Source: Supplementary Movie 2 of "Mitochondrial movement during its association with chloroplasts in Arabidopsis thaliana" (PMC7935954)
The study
The authors use confocal laser-scanning microscopy to film mitochondria in leaf mesophyll cells of Arabidopsis thaliana, track them one by one, and measure their speed, path and changes of direction, with and without drugs that disrupt the cytoskeleton.

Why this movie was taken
It is part of the basic description of mitochondrial movement. It shows one protoplast (a cell without its wall) isolated from a leaf of a transgenic plant expressing MTS-Citrine, a yellow fluorescent protein targeted to mitochondria. No cytoskeletal drug is named for this movie; whether the DMSO solvent was present is not stated. Green is Citrine in mitochondria; magenta is chlorophyll autofluorescence in chloroplasts. The thin coloured lines with numbers are drawn on afterwards: each is the tracked path of one mitochondrion, made with MTrackJ in Fiji, and is not fluorescence. Single panel; frames 250 ms apart for about 30 s; the clock at top right is in seconds. The pinhole was opened wider than 1 Airy unit to follow deeper mitochondria. Scale bar 10 µm.

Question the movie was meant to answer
How do individual mitochondria move in a living mesophyll protoplast, how far and along what paths, and where are they relative to the chloroplasts?

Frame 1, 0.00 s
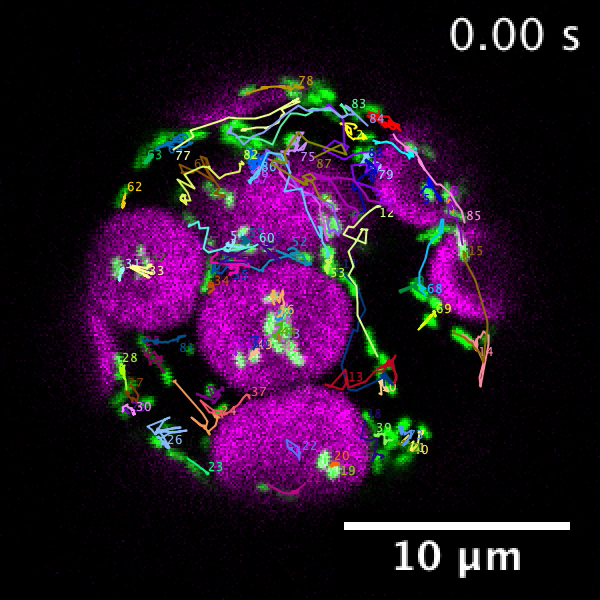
This leaf mesophyll protoplast, about 18 µm across, packs its organelles into a thin layer of cytoplasm, probably wrapped around a large vacuole that occupies the unlabelled spaces. Chlorophyll marks chloroplasts up to about 7 µm wide, and MTS-Citrine marks far smaller mitochondria, seen singly, in short rods and in clusters. In other plant-cell work, myosin XI motors carry mitochondria along actin filaments, while thermal jiggling, cytoplasmic flow and tethering to neighbours also shape their motion. Mitochondria and chloroplasts exchange metabolites, notably in photorespiration, so closeness could shorten diffusion paths. The tracking asks how far each mitochondrion travels, how often it turns, and whether chloroplasts guide or hold it.

At the start, mitochondria line the cell's edge, fill the gaps between chloroplasts and lie over chloroplast faces. Overlap there need not mean contact, because the wide pinhole merges depths. A single frame cannot show motion, but the tracks appear to be drawn in full already and forecast two behaviours. Some mitochondria stay within about a micrometre, such as those over the left and central chloroplasts; others cover several micrometres, including number 12, whose path skirts the central chloroplast. That contrast suggests local confinement alongside directed transport, but the paths alone cannot identify the motor.

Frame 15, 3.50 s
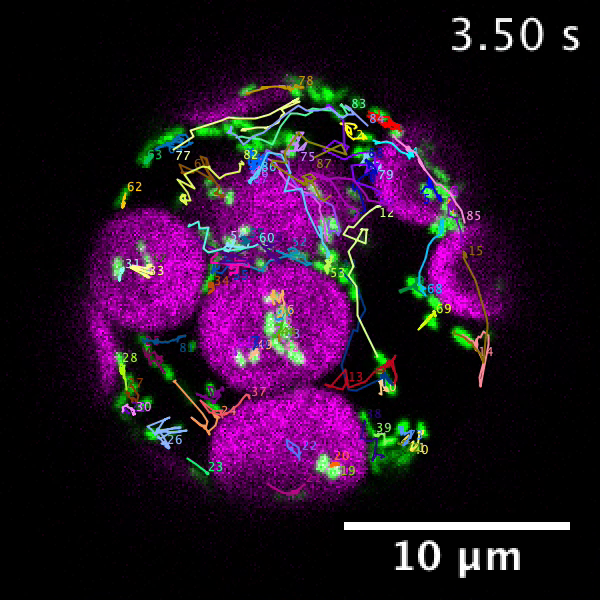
Only part of the mitochondrial population is on the move, while the chloroplasts stay nearly fixed. That argues against the whole cytoplasm streaming past and for forces acting on individual organelles. The clearest run follows the central chloroplast's right flank: a rod leaves the end of a short chain beside the lower part of that flank and travels about 2.6 µm up the edge in 3.5 s (about 0.7 µm/s), lengthwise to its path. A fainter mitochondrion slides along the cell's margin past the upper-right chloroplast, covering over 1 µm. Myosin pulling along actin probably explains such directed runs, though local flow remains possible.

The clusters over the central, left and lower chloroplasts hardly shift, supporting the confinement their short tracks suggested. They may be tethered, wedged between organelles or simply without an engaged motor.

The rod at track 23 slides about 1.4 µm along its path while fading, so it is probably also leaving the focal depth. The mitochondrion that lay over the right chloroplast's upper rim, where track 15 ends, moves about 1 µm up into the group between the two right-hand chloroplasts. Neither change means that an organelle was lost.

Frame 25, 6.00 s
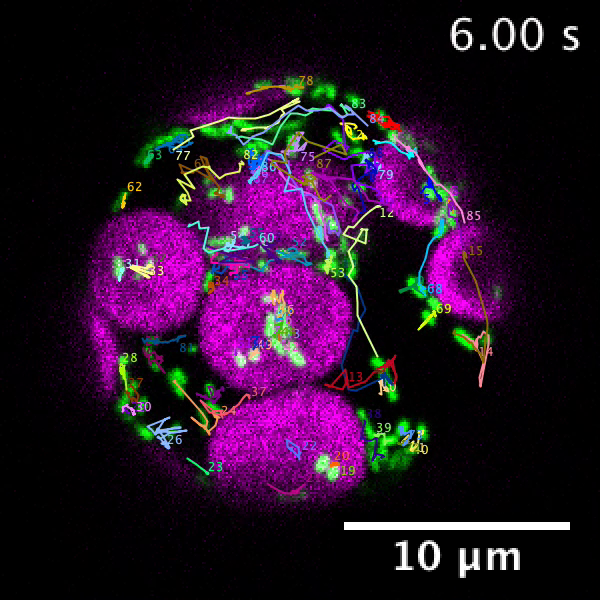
Mitochondrial transport continues alongside local holding. The mitochondrion on the upper right flank of the central chloroplast continues the run noted earlier: it leaves the shoulder and enters the gap beside the upper chloroplast, advancing about 1 µm in 2.5 s along part of track 12's route, more slowly than before. It bends around the chloroplast, which could reflect an actin cable lying there or simply the narrow cytoplasmic corridor between plastid and vacuole.

Below the left chloroplast, a faint mitochondrion, probably slightly out of the focal depth, slides over 1 µm along the long path that ends near track 24 and reaches the lower chloroplast's edge. Behind it, near that path's start, the mitochondrial signal roughly doubles in area from about 5.5 s and shifts the same way. A second mitochondrion has therefore probably come up from another depth over the one already there.

At the top margin, a mitochondrion has left the far end of track 78 and others are spaced differently, consistent with travel along the cell's edge, although identities are hard to follow there.

The clusters over the central, left and lower chloroplasts stay put. Mobile and held mitochondria less than a few micrometres apart strengthen the case for local control over bulk flow.

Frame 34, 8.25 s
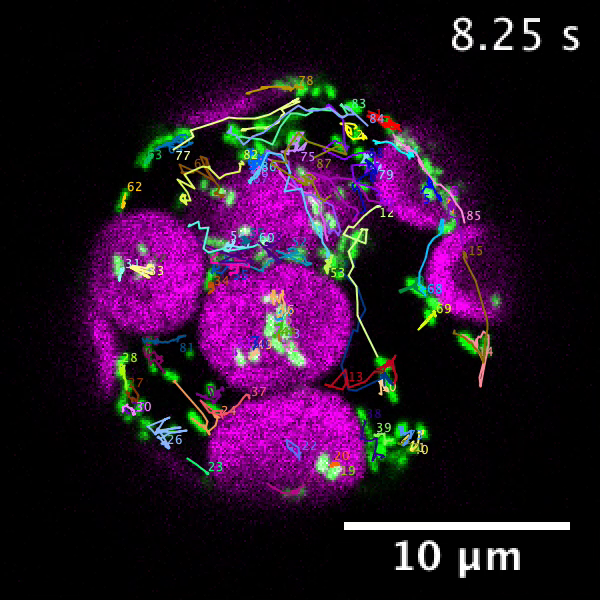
A mitochondrion below the left chloroplast makes the fastest burst so far, showing that transport here is episodic. It runs along the long path that ends near track 24, covers about 2 µm in 2.25 s, nearly half of it between 6.75 and 7.5 s at about 1.2 µm/s, and almost stops beside the lower chloroplast. Such a fast, straight burst is hard to explain by thermal jiggling and fits myosin pulling along actin; the slowdown may mean motor release, crowding or a tether. A faint mitochondrion slid down the same route seconds earlier, so a lasting guide, perhaps an actin cable, probably lies there.

The smaller mitochondrion near the run's start is probably the one that lay there before, and the sprinter draws out from on top of it. Because the signal had doubled beforehand, two overlapping mitochondria parting is likelier than fission, and the stretched look at 6.75 s is two bodies end to end.

The mitochondrion beside the central chloroplast advances about another 1 µm toward track 12's loop at a similar pace. The chloroplasts and the clusters over them stay put, so the burst is local rather than whole-cell flow.

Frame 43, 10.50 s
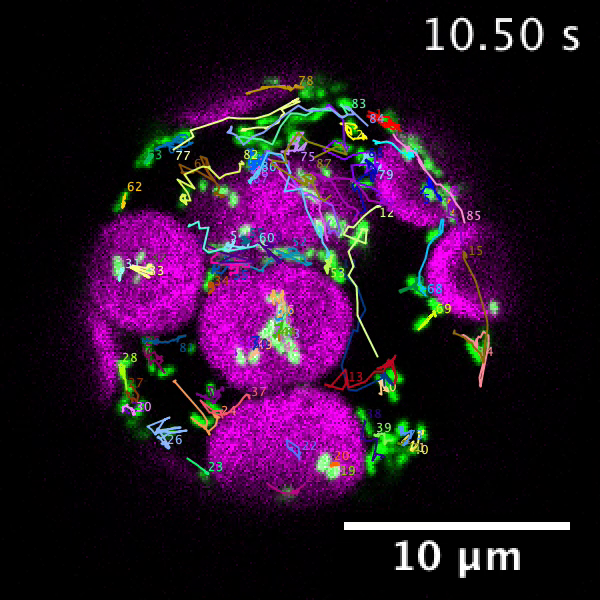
Transport has slowed to short, separate shifts, so directed runs in this cell appear brief and uncoordinated. The mitochondrion that sprinted below the left chloroplast has stalled against the lower chloroplast and swung round to lie more sideways; crowding or a tether probably holds it, while thermal or residual motor forces still turn it. The smaller mitochondrion left near its starting point does not follow it, but drifts slightly back toward its neighbour, so it probably does not share the same ongoing drive.

Elsewhere, one mitochondrion moves about 0.7 µm along the strand beneath the upper margin. Below the right chloroplast, those at tracks 69 and 14 each slide roughly half a micrometre in different directions, which again argues against a single current. The track 12 traveller draws up into its loop and makes little further headway.

The clusters over the left and lower chloroplasts remain held, while the central one loosens slightly as members on its left side splay outward by a few tenths of a micrometre. Over the right chloroplast, a mitochondrion brightens as it comes into the focal depth and edges about 0.3 µm toward the plastid's lower rim.

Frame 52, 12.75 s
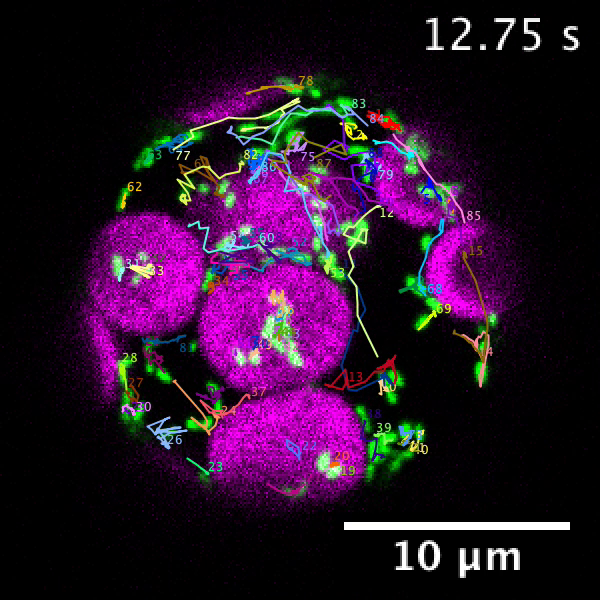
Mitochondria keep moving in short, independent steps, with no burst like the earlier one. Below the right chloroplast, the mitochondrion at track 14 moves about 1 µm toward the lower end of its path and lies lengthwise along it, while a smaller one just above, at the plastid's edge, shifts about half a micrometre the same way. Alignment with its travel fits pulling along an actin strand, although a narrow cytoplasmic channel could orient it too.

Over the upper chloroplast, a mitochondrion appears to move nearly 1 µm away from the central chloroplast, while its neighbours near track 53 barely shift. Because these movements run in different directions, they again favour locally acting forces over a shared current.

The former sprinter remains beside the lower chloroplast, and the track 12 traveller is still in its loop, so stalls can last seconds. Clusters over the left, central and lower chloroplasts stay held, consistent with tethering or crowding, which this movie cannot separate.

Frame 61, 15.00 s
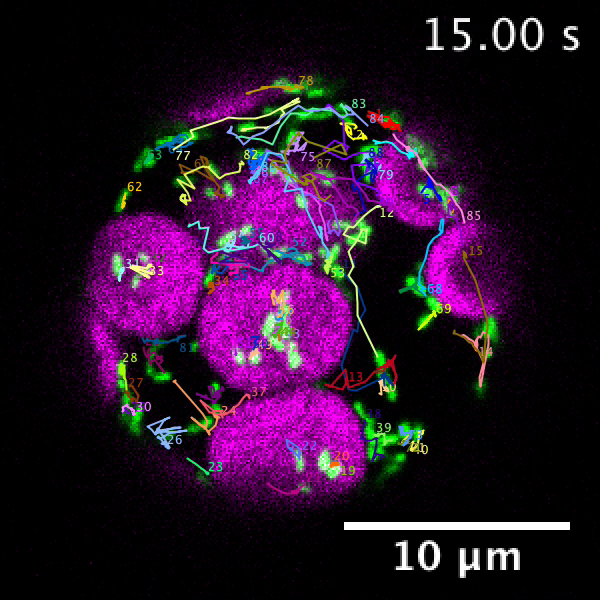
Mitochondria continue to move over short distances in separate directions, yet some share a route. Over the upper chloroplast, two move one behind the other away from the central chloroplast, each gaining 1 µm or more in 2.25 s, while neighbours around tracks 53 and 60 barely shift. A shared, sustained heading is more consistent with directed transport, probably by myosin along one actin cable, than with random jiggling, although the cable itself is unlabelled.

Below the right chloroplast, mitochondria trade places in brightness rather than turning round. The one at track 14 continues about 0.6 µm outward to its path's lower end and dims, probably leaving the focal depth, while another slides off the plastid's rim and joins a bright group just below it.

At the far edge of the lower chloroplast, one of two faint mitochondria swings up over the plastid and brightens as it comes into focus, travelling about 1.2 µm from 13.25 s to reach track 22. Because both were already visible at the edge, its arrival is movement and not division.

The clusters over the left and central chloroplasts and the track 12 traveller remain held, so stalling outlasts these brief runs.

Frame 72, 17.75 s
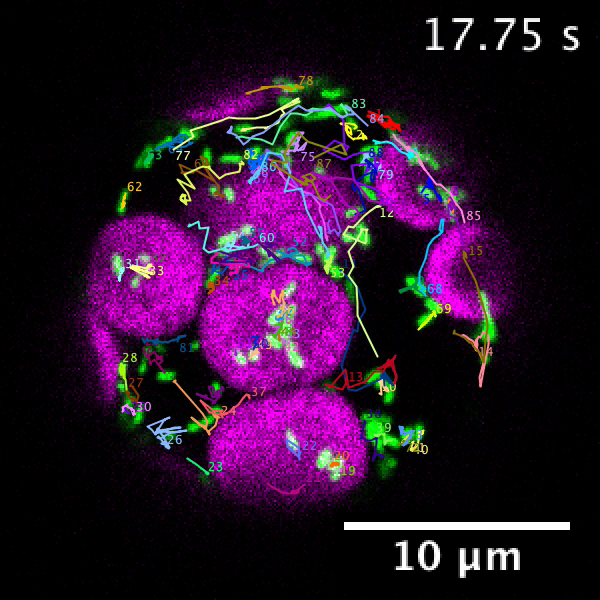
Even mitochondria that seemed held can make brief moves. The one at track 22, over the lower chloroplast, covers most of a roughly 0.8 µm step toward the central chloroplast within about a second, then stops. Its companion from the plastid's far edge goes a different way, sliding more than 1 µm and joining the bright pair at tracks 19 and 20 by about 17 s. In the central chloroplast's cluster, the upper member edges out by 16.5 s. Such steps and stops fit brief motor pulling against a tether or crowding, but sliding in depth could look similar.

Beside the right chloroplast, a long mitochondrion draws out of the group below the plastid and up over its face along track 15, its leading end advancing about 1 µm from 15.5 s. Over the same seconds, one member leaves the group at track 12's loop and moves about 0.8 µm toward the upper-right chloroplast, while the traveller's other neighbours stay. Release is therefore individual even within a stalled group.

On the lower chloroplast's right flank, an elongated mitochondrion draws into the group at track 39 by 15.5 s; crowding there hides whether it fused or merely overlaps. Another near track 13 shifts under 1 µm toward the lower chloroplast. The left chloroplast's cluster stays put.

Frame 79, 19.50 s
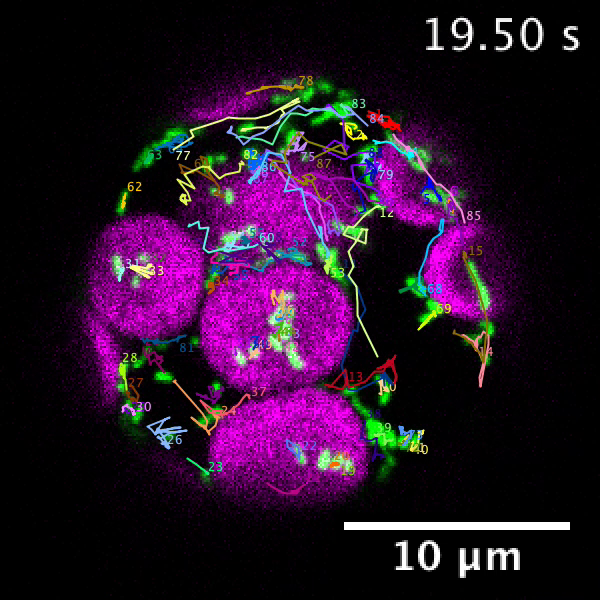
Some mitochondria undo recent moves while others begin new ones, so held organelles can travel out and back over short distances. The one beside track 22, over the lower chloroplast, returns most of the roughly 0.8 µm it had stepped, mainly between 18.5 and 19 s. In the central cluster, the upper member also appears to draw back. Such returns could reflect recoil on an elastic tether, a reversed pull or thermal movement within a confined space.

Beside the right chloroplast, the long mitochondrion continues up track 15, its leading end gaining about another 1.4 µm, and by 19.5 s its trailing end has pulled clear of a small body left near the plastid's rim. Its alignment with the path fits pulling along actin, probably by myosin. The separation could be fission, but two overlapping mitochondria parting is equally plausible.

Near track 13, a mitochondrion bends away from a short chain, detaches by about 19 s and settles in the cleft between the central and lower chloroplasts, having moved about 1.2 µm. By 19 s, another extends from the group near track 39 up the lower chloroplast's flank. At track 12's loop, a rod begins to slip out over the upper chloroplast after 18.75 s, so that stall is breaking for at least one member. The left chloroplast's cluster stays held.

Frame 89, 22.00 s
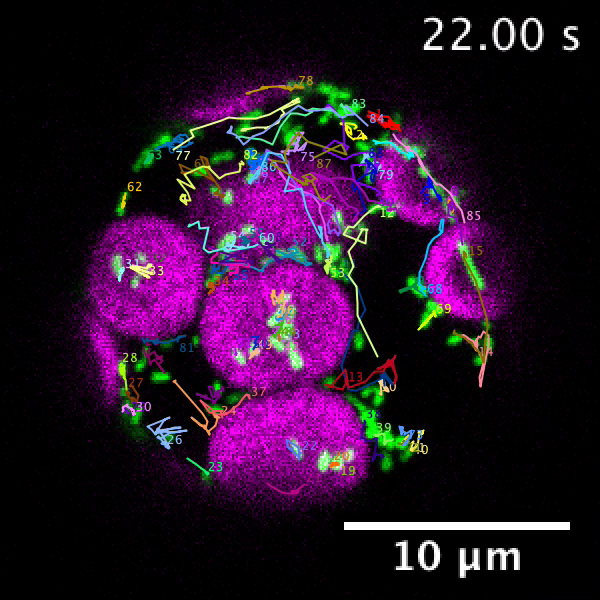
A mitochondrion that had been resting in the cleft between the central and lower chloroplasts makes the fastest run seen so far. From 21.0 s it shoots up the central chloroplast's right flank, above track 13, covering about 1.9 µm in one second and exceeding 2 µm/s at first, then slows sharply. Such a sudden start from rest fits a motor engaging with actin, and the speed lies within the range known for myosin-dependent mitochondria near the tips of Arabidopsis root hairs, up to about 2.6 µm/s (PMC2694364). It enters the corridor that the track 12 traveller climbed in the first seconds.

At the right chloroplast, the elongated body advances about another 1 µm up track 15, mostly by about 20.75 s, staying lengthwise to its path. Keeping one heading over several seconds fits myosin hauling it along actin better than jiggling, though a narrow channel beside the plastid could also align it. The gap to the small body behind has widened, so the two do not move as a unit; whether they were ever joined remains open.

The rod slipping out of track 12's loop lies over the upper chloroplast by 20 s and pauses there, leaving only a faint mitochondrion, probably out of the focal depth, in the loop. Near track 39, mitochondria rearrange along the lower chloroplast's flank. The left chloroplast's cluster remains held.

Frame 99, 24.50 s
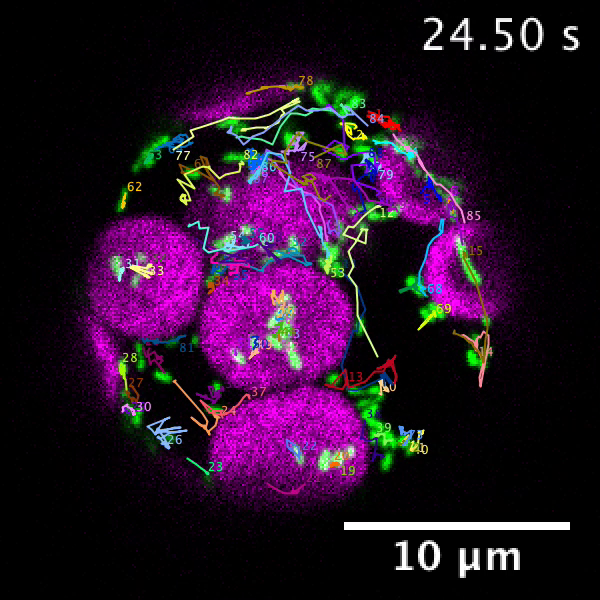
Being held at track 12's loop was a temporary state: the rod that had slipped out onto the upper chloroplast and paused there now changes course. From about 22.5 s it heads along the last stretch of track 12's path, advancing about 1.4 µm toward the upper-right chloroplast, with the fastest part after 23.75 s. A pause followed by travel in a new direction fits a mitochondrion taken up by another actin filament, or pulled again once a tether lets go, better than steady flow. Other mitochondria already lie near the path's end, which makes identities uncertain there.

The mitochondrion on the central chloroplast's right flank, after its sprint, slides only about 0.7 µm further up that edge, mostly after 23.25 s. It keeps to the plastid's edge at roughly a fifth of its earlier speed, so the route persists while the drive varies; an actin cable and a narrow cytoplasmic corridor could guide it equally well.

The elongated mitochondrion at track 15 has almost stopped. The clusters over the left and lower chloroplasts stay held, and in the central cluster only one small outlying member starts to creep, by about 0.3 µm. One run ends as others begin, again arguing against shared flow.

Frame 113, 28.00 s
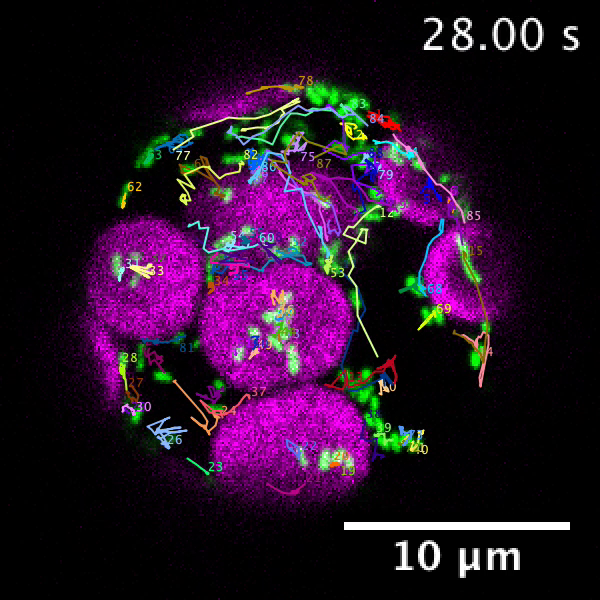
Several mitochondria make separate directed runs while chloroplasts stay nearly fixed, and one run shows a route being reused. The mitochondrion on the central chloroplast's right flank continues up that edge by about 1.2 µm at roughly 0.3 µm/s, in the corridor that the track 12 traveller used earlier. Two organelles taking the same route in the same direction suggest a lasting guide, either an actin cable or a narrow channel beside the plastid.

Over the upper chloroplast, another mitochondrion moves about 1.4 µm away from the central chloroplast, mostly by 26.75 s, then slows. At the near edge of the upper-right chloroplast, a mitochondrion by track 79 travels a similar distance the opposite way, toward track 12's end. Such opposing movements fit myosin hauling individual organelles better than shared flow.

Over the upper-right chloroplast, a mitochondrion becomes visible by 25.75 s, elongates, then shortens; tilting or a depth shift could explain this. Track 12's signal gains little ground, so its restart was brief. Over the central chloroplast, the small outlying mitochondrion keeps creeping, about 0.7 µm in all since 22 s at little over 0.1 µm/s. That is far slower than the runs beside it and may reflect slow tether rearrangement or weak pulling. The left cluster remains held.

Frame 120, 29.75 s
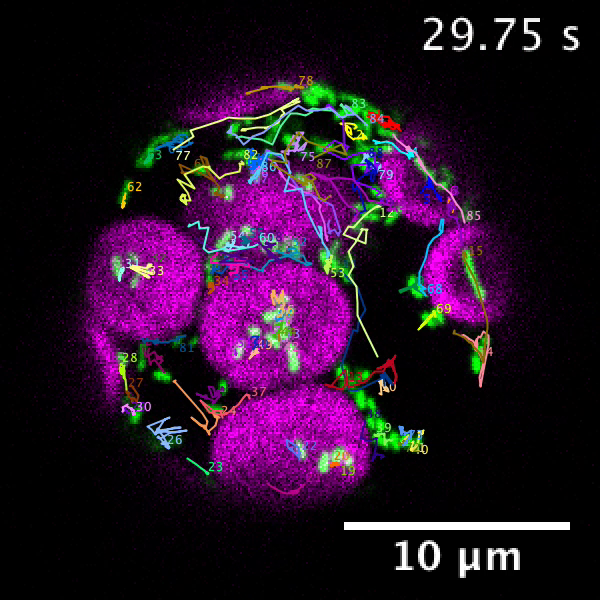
In the final interval, mitochondria again start and stop independently. The one on the central chloroplast's right flank climbs roughly another 1 µm, mostly by 29.0 s, and comes up against the group near track 53, where it slows. It has now followed that plastid edge for more than eight seconds, which strengthens the idea of a lasting guide, though an actin cable and a narrow channel remain indistinguishable. Crowding probably slows it.

Over the upper chloroplast, a mitochondrion resumes moving away from the central chloroplast, gaining about 1 µm. The elongated mitochondrion at track 15 settles back about 0.6 µm, perhaps by recoil or a reversed pull.

The chloroplasts have shifted by no more than about 0.4 µm over the whole 30 s, the left one most, and mitochondria over the left chloroplast have moved no further than that. This cell therefore shows brief directed runs, often along plastid edges, beside long holding. That fits myosin-driven transport on actin competing with tethers or crowding, but only cytoskeletal disruption could test it.

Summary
This mesophyll protoplast moves mitochondria individually through thin cytoplasm between chloroplasts and, probably, a large vacuole. At 0 s, MTS-Citrine shows mitochondria along the margin, between chloroplasts and over their faces. One climbs the central chloroplast's right flank by about 2.6 µm in the first 3.5 s (about 0.7 µm/s), then stalls at track 12's loop by about 10 s. Below the left chloroplast, another covers about 2 µm between 6 and 8.25 s, peaking near 1.2 µm/s, and stops. Members of the stalled group at track 12's loop leave one at a time from about 15.5 s; one pauses over the upper chloroplast and then moves on at 22.5–24.5 s. At track 22, a mitochondrion steps out and returns (15–19 s), and a long one advances along track 15 (about 15.5–21 s). The fastest run follows at 21–22 s: a mitochondrion resting between the central and lower chloroplasts covers about 1.9 µm in one second up the central flank, exceeding 2 µm/s, then continues slowly until about 29 s. Mitochondria over the left chloroplast stay within about 0.4 µm.

Starts, stops and opposing directions argue against a shared current. In Arabidopsis root hairs, mitochondria move by myosin along actin, and wiggle or stand still when filaments remodel or detach (PMC2694364). In the study's separate cytochalasin-treated protoplast, mitochondria nearly keep their places for 30 s, so most movement here probably needs intact actin; the motor remains untested by this movie.

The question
The movie answers partly. It clearly shows mixed behaviour: many mitochondria stay within about 1 µm, while others make stop-and-go runs of 1–3 µm, often curved along chloroplast edges and ranging from about 0.3 to over 2 µm/s, with some short returns. The 0.00 and 3.50 s frames show the first flank run, 6.00 and 8.25 s the sprint, and 15.00 and 22.00 s the advance at track 15. The authors' longest paths span several micrometres, though crowding and depth changes left me unable to follow every identity. Mitochondria lie beside and over chloroplasts and along the margin (0.00, 29.75 s), but the wide pinhole means overlap does not prove contact. One cell cannot establish typical values, and no frame identifies the motor.

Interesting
1. The left chloroplast drifts steadily by about 0.4 µm between 0.00 and 29.75 s. Of the mitochondria over it, two also shift by about 0.4 µm, one almost exactly with the plastid, while a third barely moves. Some may be attached to the plastid and another to the cortex or ER. The drift is fairly sure, the attachments a guess. Test: 3D imaging with plasma-membrane and ER markers.

2. Routes are reused. Mitochondria climb the central chloroplast's right flank twice, before 10.5 s and after 21 s, in the same direction. Two also follow the path toward track 24 within seconds of each other (about 2–8 s). A lasting actin cable or a narrow corridor could guide them. Confidence in reuse is good, in cause low. Test: co-image Lifeact and a vacuole-membrane marker, then apply latrunculin.

3. Mitochondria grouped near tracks 39–40 at 0.00 s, joined by some from the short chain near track 13, become a line up the lower chloroplast's flank by 22.00–29.75 s, reaching its junction with the central one. The fastest runner also waited in that junction. This could reflect recruitment to a plastid junction, or chance spreading. The redistribution is fairly sure, its purpose unknown. Test: photoconvert the group and compare many cells under different light or CO₂.

